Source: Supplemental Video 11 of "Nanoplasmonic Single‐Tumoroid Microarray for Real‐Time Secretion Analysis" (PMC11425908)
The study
The authors place single colorectal cancer tumoroids (from the HCT116 line or from patients MS, NW and NS) in PDMS microwells on a gold nanohole sensor chip. They record VEGF-A secretion by label-free spectroscopy and, in parallel, tumoroid size and movement by bright-field imaging, under normoxia, hypoxia, or hypoxia after actinomycin D pre-treatment.

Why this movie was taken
It is the example of an NS patient-derived tumoroid under hypoxia (1% oxygen), without drug; the identity comes from the caption number, not from a label in the frames. Single-panel greyscale bright-field view (10× objective), no fluorescent marker, cropped to one microwell unit: a central tumoroid well joined on each side, through a channel with micropillars, to a smaller detection well. The pale vertical band over the left detection well is probably the highlighted spectrometer slit. Images about every 10 min; printed clock 0 to 21.38 h. Scale bar 100 µm.

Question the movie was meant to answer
Do the size, shape and position of a single tumoroid change over the recording in this condition, and if so how?

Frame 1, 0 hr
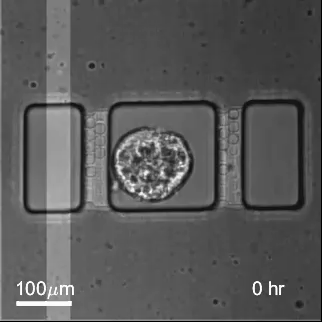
The system is a single colorectal tumoroid, a ball of cancer epithelial cells grown from patient NS that hold together through cell-cell adhesions. It sits alone in a well with no matrix visible around it, so the cells have mainly each other to pull on. At 1% oxygen, colorectal cancer cells generally stabilise HIF-1α, shift toward glycolysis and raise VEGF-A transcription. Secreted VEGF-A can diffuse past the micropillars, which hold back the tissue, to the sensor in the detection wells. Bright-field reports none of this signalling; it shows whether the tissue grows, shrinks, reshapes or moves, which would affect how secretion is interpreted.

At the start the tumoroid is compact and cohesive, about 140 by 135 µm, lying close to one side wall of a well roughly 190 µm wide. Its smooth, continuous border suggests that surface cells are tightly joined and under tension, with one blunt corner breaking the roundness. The mottled interior reflects light refracted through many stacked cells; the dark patches could be small lumens, dense cell clusters or dying cells, which this contrast cannot separate. A small fragment beside the wall is probably a shed cell or debris. Both detection wells are free of cells.

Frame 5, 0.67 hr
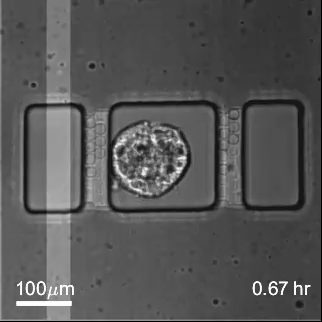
The tumoroid moves as one cohesive body while its outline spreads slightly. It has shifted roughly 10 µm, mostly along the side wall and away from the small fragment, with the larger steps in the second half of the interval, and now presses closer against that wall. It measures about 144 by 140 µm against 143 by 134 µm at the start, some 5% more projected area. Forty minutes is too short for division to add this, so settling or flattening onto the floor is likelier than growth.

The fragment stays in place, which argues weakly against flow sweeping the well, though the fragment may be stuck. Basal cells probably grip the floor or wall and pull through actomyosin, but passive settling or rolling remains possible. The blunt corner persists, so any rotation is small.

Cells within also appear to be rearranging: dark patches change contrast, a rounded, bright-rimmed profile emerges near the border beside the fragment, and a small bump rises on the opposite edge. The profile could be a rounding or dividing cell, or one brought into focus by tilting. Nothing here can yet be assigned to hypoxia.

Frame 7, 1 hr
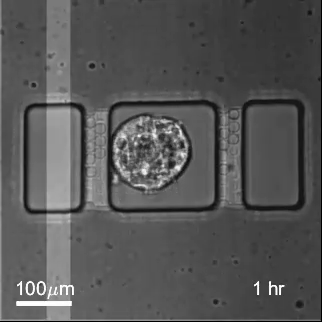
The tumoroid makes one quick step along the side wall and then nearly stops. Its outline shifts about 10–13 µm within the first 10 minutes and barely moves in the next 10. The fragment beside the wall, which had stayed behind until now, moves about 10 µm in the same direction in that same step. It is probably stuck to the tumoroid's surface, or one push carried both. At about 145 by 140 µm, the tumoroid is only marginally larger than at 0.67 h, so the cell mass is being relocated, not grown.

A step followed by a pause would fit cells gripping, pulling and releasing the surface, or a passive roll that settles. Some internal landmarks travel with the outline, but a bright central spot moves only about half as far, suggesting tilting or rolling, or cells sliding past each other, rather than pure gliding. Small projections now trail at the edge left behind; they could be stretched adhesions, blebs or residue.

The bump on the leading edge has flattened, and the bright-rimmed profile is no longer distinct. Its brief appearance favours a change of focus during tilting, though a rounding cell is not excluded; no daughter cells can be resolved.

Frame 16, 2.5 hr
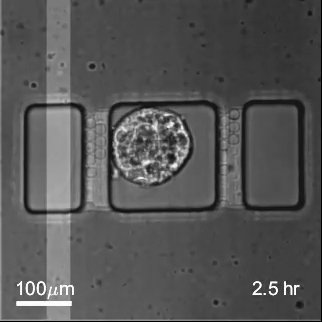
The tumoroid sits almost still for about 80 minutes, slipping back a few micrometres at most, then jumps roughly 15 µm within the last 10 minutes to meet the adjoining wall, so it now lies in a corner of the well. It measures about 147 by 143 µm. Its projected area has crept up by about 4% since 1 h and some 11% since the start; gradual flattening probably dominates, with growth possible.

In this jump the bright internal spot, the rounded dark profiles and the blunt corner all move with the outline. The cells therefore travelled together as a nearly rigid, adherent mass, with little rolling or sliding past each other; the tilting suggested for the earlier step does not explain this one.

A long hold followed by sudden release could mean that actomyosin tension built up against a few surface adhesions until they let go. The small projections at the trailing edge are less evident afterwards, which is compatible with this. A passive nudge is equally possible. The wall-side fragment slips back with the body and then jumps about 17 µm with it, as in the earlier step, so it is probably attached, or the same push moves both. Neither can be tied to hypoxia.

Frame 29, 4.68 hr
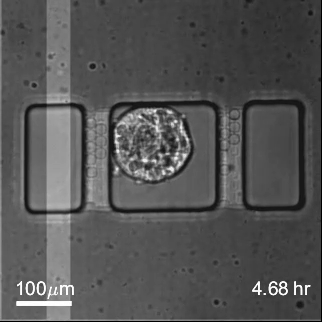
The tumoroid has stopped travelling and now turns slowly in place while reshaping, held in the corner of its well. Over about two hours its centre moves only a few micrometres, but features beside the side wall creep roughly 10 µm toward the adjoining wall while those on the open side shift about 6 µm the other way. These opposite motions fit a cohesive turn of 7–10°, slow enough for adhesion turnover and unequal traction at the two walls, though weak flow could also drive it. The border facing away from the adjoining wall draws in by roughly 5 µm, mostly in the first 70 minutes, and then holds. The body is now about 147 by 141 µm, with no sign of growth in this interval.

Cells inside change as well. Several large rounded profiles and a bright crescent at the border fade, and the interior becomes finer-grained, while a bright streak near the centre persists. Local cell rearrangement, collapse of small lumens or a change of height as the body turns could each contribute, though the well walls stay equally sharp.

The blunt corner sharpens beside a flatter, at times slightly indented face, probably from uneven cortical tension. Small protrusions also appear on the surface; blebs, loosening cells or attached debris cannot be distinguished. The tissue remains cohesive, without clear breakup.

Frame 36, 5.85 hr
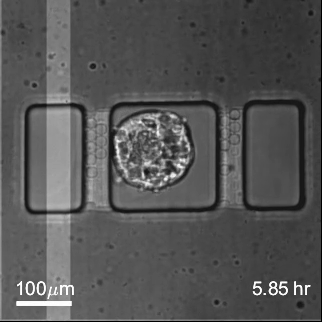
The tumoroid reverses course, leaving the adjoining wall and moving back along the side wall, so its lodging in the corner was not permanent. After little movement for 20 minutes, its body drifts about 8–12 µm over the next 50 minutes, more gradually than the earlier jumps. The central streak travels with the outline, indicating mainly whole-body movement.

The fragment beside the wall again moves with the body, in the same direction and by a similar distance, as in the steps before 1 h and 2.5 h. It may be attached to the tumoroid, pushed by it, or carried by the same weak flow, so it gives no evidence against flow. Adhesion turnover with cell traction remains possible.

The tumoroid also rounds up as its blunt corner softens, and it now measures roughly 149 by 144 µm. This slight widening is too quick to suggest growth by division; flattening, tilting, swelling or release from the shadowed wall could explain it. Rounded profiles sharpen along the side-wall border, so their earlier fading does not establish lumen collapse. Small surface protrusions persist without visible breakup.

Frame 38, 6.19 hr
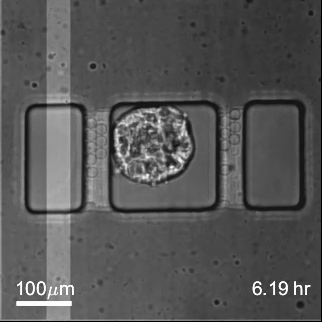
The tumoroid reverses again and returns to the corner it had just left, so its travel is now back-and-forth along the side wall rather than steadily directed. The body shifts about 10 µm toward the adjoining wall, most of it in the first 10 minutes, and slows as it meets that wall. Its width stays near 145 µm with only slight shortening along the direction of travel, which is too small to call growth or shrinkage.

The wall-side fragment follows in the same direction, perhaps slightly farther than the body, and ends against its border. Following both reversals makes attachment more likely, but weak oscillating flow could carry both. Alternating pulls by cells gripping different surfaces remain possible.

As the tumoroid settles, the blunt corner on its open side returns beside a flatter, slightly indented face, suggesting uneven cortical tension or pressing on the wall. A rounded profile near the trailing border becomes clearer, probably through slight tilting or cell rearrangement. The tissue stays cohesive.

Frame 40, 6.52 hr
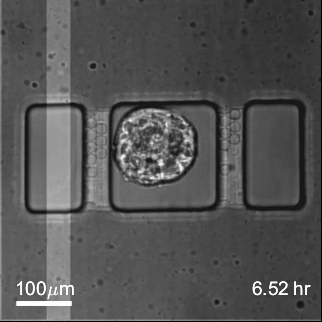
The tumoroid pauses, then eases out of its corner and rounds up, so its hold on the walls is again temporary. For the first 10 minutes it is almost still. In the next 10 it shifts about 5 µm away from the side wall and slightly off the adjoining wall, its blunt corner smoothing. At roughly 148 by 144 µm, its size is unchanged within error, which points to cortical tension relaxing evenly, or a change in orientation, with no sign of growth.

The internal streak shifts about twice as far as the outline, while a rounded profile near the opposite border hardly moves. This suggests that the mass turned or tilted, or that cells slid past each other, in contrast to the earlier rigid jump.

The fragment is no longer distinct in its former place. It may be among the small bumps on the nearby border, but detachment or loss of focus is also possible, so the suggested attachment remains unproven. Adhesion release and a weak passive nudge both remain plausible.

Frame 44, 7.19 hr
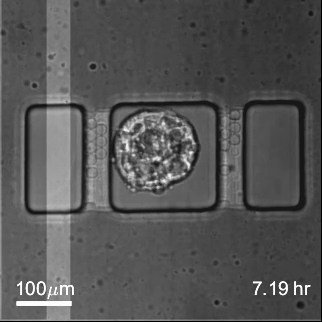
The tumoroid turns and spreads slightly as it leaves the adjoining wall. Its opposite border advances about 10 µm, while the border by the adjoining wall retreats only a few micrometres, mostly in the last 10 minutes. Inside, features beside the side wall move about 13 µm away from the adjoining wall as those on the open side shift about 5 µm toward it, a cohesive turn of 10–13°. The body measures roughly 155 by 152 µm, some 5% more projected area. Division could not add this in 40 minutes; flattening, relaxing cortical tension, swelling or tilting could.

On the advancing border a rounded bump appears after about 20 minutes and persists, among smaller beads. It is probably a loosening or extruding surface cell or a large bleb, though tilting could bring it into profile. An oval, bright-rimmed profile near the corner becomes clearer and lengthens while the central streak fades, suggesting local rearrangement or a change in orientation. A small lumen or a rounded cell would both fit.

A small particle, perhaps the lost fragment, moves along the side wall in the direction the turn carries that face, so it probably rides on the surface. Traction and weak flow both remain possible.

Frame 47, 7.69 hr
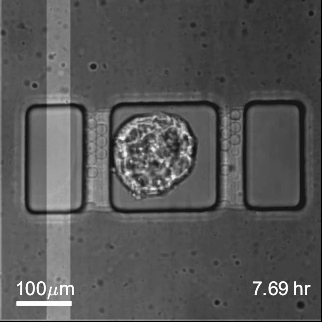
The tumoroid keeps moving along the side wall, away from the adjoining wall, and keeps turning in the same direction. Its outline advances about 8 µm, mostly in the first 20 minutes, then nearly stops. The oval internal profile and the small particle beside the side wall each travel roughly 15–18 µm, while features near the opposite border slip back about 5 µm, a further turn of about 10°. Rolling against a fixed wall should carry the far side farther, so traction near the side wall, or local flow there, fits better.

The rounded bump sinks into the border within about 20 minutes and no separate cell appears. This weakens the earlier extrusion idea and favours a bleb retracting, a cell drawn back in, or rotation out of profile. The notch beside it straightens into a flat face, probably through changing cortical tension, while a small beaded projection persists. A dark rounded profile sharpens nearby, consistent with tilting or rearrangement. At about 151 by 151 µm, the tumoroid shows no measurable growth.

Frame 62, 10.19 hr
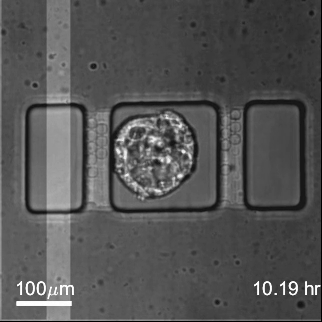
The tumoroid has nearly stopped travelling and now elongates along the side wall by pushing out a broad lobe. From about 8.5 h its border facing the adjoining wall bulges by roughly 5 µm beside a shallow notch and stays out. The lobe spans several cell widths and lasts over an hour, so a local group of cells pushing through a less tense surface fits better than a bleb. The opposite border tapers slightly, giving about 160 by 149 µm.

The outline has enlarged cumulatively since the start. Growth could now contribute, but so could flattening or swelling, because bright-field gives no height.

The oval internal profile becomes clearer and larger by about 9 h, then holds at roughly 25–30 µm. That is large for one cell, favouring a small lumen or vacuole, though a focus change is possible. Elsewhere the interior repeatedly changes contrast while the outline hardly moves, suggesting continuing local rearrangement. Cohesion persists.

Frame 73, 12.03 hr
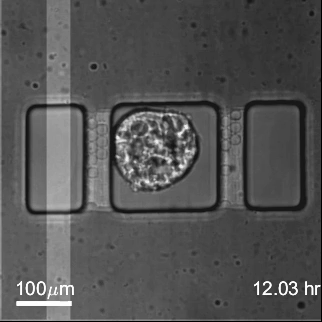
The tumoroid undoes its elongation in one sudden step, rounding up as it moves back toward the adjoining wall. Until about 11.9 h it stays elongated and widens slightly on the open side, its projected area peaking near 11.4 h. The lobe meanwhile broadens into the neighbouring surface and its notch shallows by about 11.7 h, fitting local relaxation of uneven cortical tension. Within the last 10 minutes the opposite, tapered end draws in by roughly 15 µm, while the border beside the old notch advances 7–9 µm.

The oval internal profile follows the same way but less far than the retracting end, so the tissue shortened as well as shifted. Adhesions at the tapered end may have let go under actomyosin tension; a passive nudge or tilt would also fit.

The step takes about 6% off the projected area, leaving about 156 by 148 µm, close to the 7.7 h dimensions. Cells cannot be lost that fast without visible shedding, so this part of the earlier enlargement was shape or orientation, not growth. The oval profile stays large and bright-rimmed for the whole interval, which strengthens the lumen or vacuole reading. Dark bands lengthen beneath the former lobe, probably through local cell rearrangement, and cohesion persists.

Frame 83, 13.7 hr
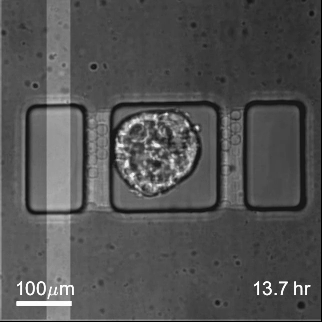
The tumoroid turns first one way and then back as it re-extends along the side wall, so the shortening seen at 12 h was another phase of reversible shape change. Until about 12.7 h its centre barely shifts, but landmarks turn together by 7–8°. From 12.7 to 13.4 h they turn back by about 13–15°: features beside the side wall move away from the adjoining wall, and those on the open side, including a surface bead, move toward it. The tapered end creeps out meanwhile, and in the last 20 minutes the whole body slides about 5 µm away from the adjoining wall. Unequal traction or adhesion turnover at the walls could drive this; weak flow remains possible. At about 158 µm across, the outline exceeds its starting size, so some growth is possible, but flattening or swelling is not excluded.

The bead, bright and about 10 µm across, appears on the open-side border by 12.4 h and persists. Blebs usually retract within minutes, so an extruding cell, a dying fragment or stuck debris fits better.

The oval profile persists and its rim strengthens, again fitting a lumen or vacuole. A rounded profile emerges at the tapered end by 13.2 h as the central streaks break up, suggesting local rearrangement or tilting. The main body stays cohesive.

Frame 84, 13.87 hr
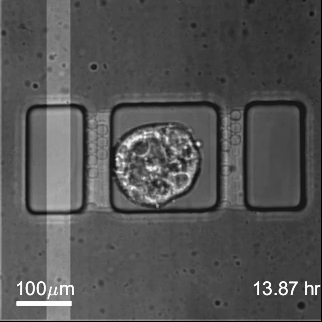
The tumoroid makes its largest step yet, jumping 20–24 µm along the side wall in 10 minutes and nearly reaching the wall opposite the adjoining one. At over 2 µm/min, this outpaces typical epithelial crawling, so sudden adhesion release after the slow creep since 12.9 h, or a passive nudge, fits better than steady traction. It stays against the side wall. The border left behind moves slightly farther than the leading one, so the tissue shortens by about 5 µm to roughly 157 by 153 µm, with no sign of growth.

The oval profile and the surface bead each move about 28–30 µm, farther than either border, so the mass probably turned or tilted as it slid. The bead rides along intact, which makes firm attachment more likely. A second bright-rimmed profile, about 25 µm across, appears near the open-side border as the interior contrast changes; tilting an existing lumen, vacuole or cell cluster into view is likelier than forming one this fast. Cohesion survives the jump.

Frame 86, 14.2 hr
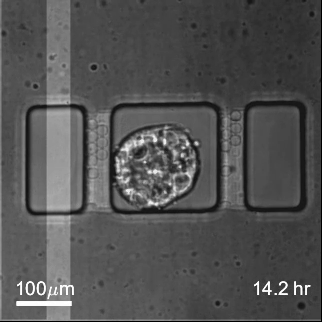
The tumoroid settles against the wall it had nearly reached, so the big jump ends in contact, with no rebound. It covers only about 4 µm more along the side wall, mainly in the first 10 minutes, and now touches both walls at this corner. The open-side border draws in by about 3 µm, giving roughly 153 by 153 µm: slight rounding by cortical tension or tilting, with no sign of growth.

The oval profile near the side wall advances about 9 µm, while the surface bead and second rounded profile on the open side first follow and then slip back. The mass therefore probably turns slightly after the wall stops its slide; local cell rearrangement could contribute.

The second profile persists, making it a real structure, although cell cluster, lumen and vacuole remain possible. The oval profile's dark core narrows and deepens, and another rounded outline clears near the free border. Both probably reflect changed orientation, but partial lumen shrinkage is possible. The bead stays attached.

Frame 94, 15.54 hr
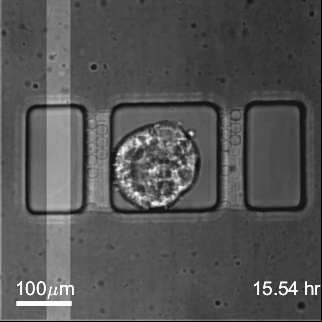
The tumoroid now pivots in its corner instead of travelling, keeping contact with both walls. By 14.7 h it rounds up and turns 6–10° one way. It then swings back past its starting orientation within 10 minutes, creeps a little further, and holds. In the swing the surface bead moves about 20 µm and the second rounded profile less, both away from the end wall, while features beside the side wall move roughly 9 µm the opposite way. This fits a back-turn of 13–17° as a cohesive body, leaving a net turn of 7–9°. Unequal traction or adhesion release at the two walls could drive it; a passive nudge is also possible.

The free end then bulges by about 6 µm as the face near the end wall flattens, giving about 158 by 156 µm, probably through uneven cortical tension rather than growth. The oval profile's core widens again, so the narrowing noted at 14.2 h more likely reflected orientation than lumen shrinkage. The second profile's rim fades late, probably from tilting.

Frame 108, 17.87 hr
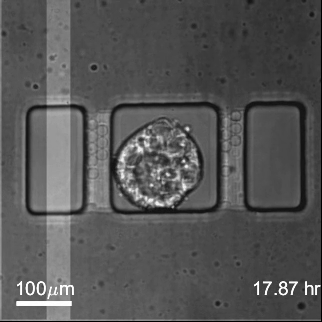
The tumoroid keeps turning slowly in its corner while its free end draws out into a blunt point. Little changes until about 16.4 h. Over the next hour the surface bead creeps roughly 10 µm along the border away from the end wall, as the oval profile sinks several micrometres toward that wall. These opposite motions match the earlier swing, but the slow pace fits adhesion turnover and steady traction better than sudden release.

From about 16.7 h, a smooth cap rises at the tip, probably a few surface cells bulging where cortical tension is lower. In the last 20 minutes the body eases about 3–5 µm away from the side wall, and a notch deepens near the end wall. At roughly 168 by 157 µm, the tumoroid is the longest it has been, with a projected area about a third above the start but no larger than at 11.4 h. The new length is therefore mostly reshaping; slower growth, flattening or swelling could underlie the overall rise.

A dark arc also outlines a rounded inner region about 70 µm across, then partly fades. A lumen, a loosened core or a change in focal depth could each explain it.

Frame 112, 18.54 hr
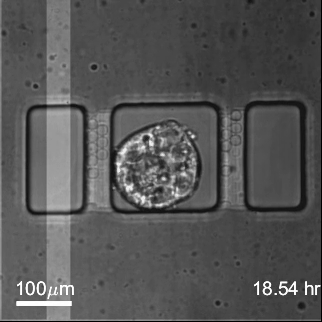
The tumoroid reverses its slow pivot, turning back the opposite way while staying in its corner and ending rounder. In the first 10 minutes the pointed tip and surface bead shift roughly 10–12 µm, the bead toward the end wall, as the body eases back against the side wall. Open-side features move about 9 µm toward the end wall and side-wall features only about 2 µm the other way, so this is a turn of about 6–8° combined with the return to the wall. After about 20 minutes of near stillness, the bead moves farther toward the end wall as a small particle on the side-wall border moves about 12 µm away from it. These opposite motions fit a second cohesive turn of roughly 5–10°.

The notch near the end wall persists until this last step, then vanishes as the broad foot rounds up. Adhesions there may have let go, allowing cortical tension to smooth the border; a passive nudge remains possible. At about 162 by 157 µm, the tumoroid is shorter than at 17.87 h but its projected area is unchanged, so only the elongation was reversed.

The dark arc fades in the first 10 minutes, favouring tilt or focus over a stable lumen. The oval profile's rim sharpens, then blurs with the turn.

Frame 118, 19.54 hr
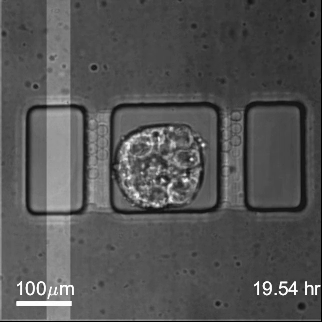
The tumoroid keeps turning in its corner, in the direction begun at 18.54 h, and becomes rounder. For 40 minutes the body barely shifts; then, over the last 20 minutes, the surface bead moves about 10–12 µm per frame toward the end wall while the particle on the side-wall border moves away from it. A dark internal spot turns with them, so this is a cohesive turn of about 15°. Gradual loss of adhesions followed by unequal traction at the two walls could drive it, as could a passive nudge.

The pointed tip flattens by about 5 µm, probably under evening cortical tension, but the tumoroid fills out elsewhere. At roughly 158 by 156 µm, its projected area is up by about 4%, to nearly 40% above the start, so the rounding is not compaction. Flattening against the floor, swelling or some growth could each contribute.

Around 19 h, before the turn, the notch near the end wall reopens and the oval profile regains its rim. Several bright-rimmed profiles, about 30–40 µm across, are clear by the end. They could be lumens, vacuoles or cell clusters exposed by slight tilting; local rearrangement may contribute. The bead stays attached.

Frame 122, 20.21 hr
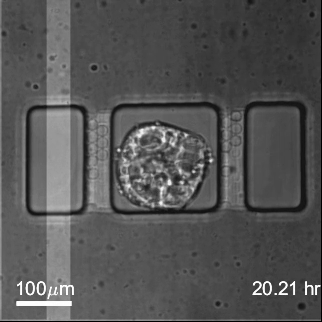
The tumoroid keeps turning in the direction begun at 18.54 h, now as it peels away from the side wall but stays in contact with the end wall. The turn is slow for about 10 minutes, then speeds up. The surface bead travels about 30 µm toward the end wall and the side-wall particle a similar distance away from it, while the oval profile and a bright internal seam turn with them. This is a cohesive turn of 15–20°.

Losing side-wall adhesions probably frees the body to pivot on its end-wall contact. A turn sustained over several frames fits continuing traction better than a single nudge, but weak steady flow could also drive it.

The body drifts about 8 µm from the side wall and becomes angular, with a blunt shoulder and straighter faces, probably through uneven cortical tension. At roughly 163 by 157 µm its outline is wider, but reshaping explains this as well as growth. Bright rims near the shoulder blur while the oval profile stays sharp, suggesting slight tilting.

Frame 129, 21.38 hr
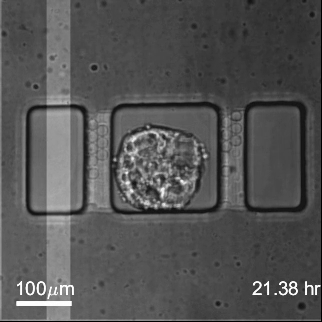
The tumoroid reverses its turn and swings back against the side wall, so the peeling at 20.21 h was another temporary release. It rests for about 20 minutes and begins to shift by 20.7 h. Most of the motion falls between 20.7 and 21.0 h, and it then nearly stops. The body moves roughly 6–8 µm toward the side wall while the side-wall particle travels about 17 µm back toward the end wall and the surface bead moves away from it, a turn of 5–10°. Renewed side-wall traction could do this, as could reversing flow.

The shoulder softens as cortical tension probably evens out. The oval profile loses definition while small rounded profiles clear along the side-wall border, suggesting tilt or local rearrangement.

The projected area peaks near 20.7 h, about 40% above the start, and falls by about 5% as the body swings back, too fast for cell loss and so probably shape or tilt. The tumoroid ends cohesive at about 159 by 150 µm along the walls, still roughly a third above its starting area. Modest growth is plausible, but flattening or swelling is not excluded, and this single movie cannot tie any of it to hypoxia.

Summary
The system is a single patient-derived colorectal tumoroid: cancer epithelial cells held together by adhesions, with little to grip but the well floor and walls. In colorectal cancer cells hypoxia raises VEGF expression through HIF (PMC4228238), but bright-field shows only the tissue's mechanics. The tumoroid stepped along the side wall in the first hour and jumped into a corner by 2.5 h, a small fragment at its border moving with it. It turned slowly there, moved back and forth until about 6.5 h, then turned as it drew away (7.2–7.7 h). It pushed out a lobe (8.5–10.2 h), shortened abruptly at 12 h and re-extended by 13.7 h. A 20–24 µm jump at 13.87 h brought it close to the opposite wall, which it touched by 14.2 h. It then mainly pivoted and reshaped, with a sustained turn from 18.5 to 20.2 h and a reversal before 21.4 h. It never broke up. Cell traction and adhesion release could explain this motion, but weak flow or vibration was not excluded.

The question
Position, shape and projected size all change. The tumoroid lies toward one end of the well at 5.85 h and against the opposite wall at 15.54 and 21.38 h, although it ends only about 10 µm from where it began. It is compact at 0 h, lobed at 10.19 h, tapered at 17.87 h and rounder at 21.38 h. Its outline rises from about 143 by 134 to 159 by 150 µm along the walls, roughly a third more projected area. The rise is fast at first (about 11% by 2.5 h), then slow and fairly steady to a peak about 40% above the start near 20.7 h, with reversible dips of about 5% at 12 h and at the end. Growth is therefore plausible, but without height it cannot be separated from flattening or swelling. In the companion NS movies, outlines end about 5% above the start under normoxia and no larger than the start under hypoxia after actinomycin D. The normoxic tumoroid is bigger and cyst-like, so one tumoroid per condition cannot show that hypoxia caused the difference.

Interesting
1. The tumoroid alternates long holds with jumps (2.5 and 13.87 h) and turns back and forth, later against two walls. This could be stick-slip adhesion under actomyosin tension; confidence is low to moderate because flow remains possible. The companion NS tumoroid pre-treated with actinomycin D jumps up to about 26 µm in 10 minutes and crosses its well while loose debris stays put. If the drug acted, such jumps need neither growth nor new transcription. Inert beads of similar size in neighbouring wells, faster imaging, and blebbistatin or integrin blockade would test the traction idea.

2. An oval, bright-rimmed profile, clear from about 9 h, persists for hours and moves with the tissue. It could be a lumen or large vacuole, a sign of retained epithelial polarity; the pale core of the normoxic NS tumoroid, probably one large lumen, suggests these cells can make them. I am moderately sure it is a real structure, but not which kind. Confocal stacks with ZO-1, F-actin and nuclear staining would distinguish a lumen from a vacuole or cell cluster.

3. A surface bead about 10 µm across appears by 12.4 h and stays attached through jumps and turns; the final border also carries several small beads. These could be extruding or dying cells, or stuck debris; confidence is low. A live nuclear dye with caspase-3/7 and membrane-integrity reporters, compared with normoxia, would test whether cell loss offsets growth.

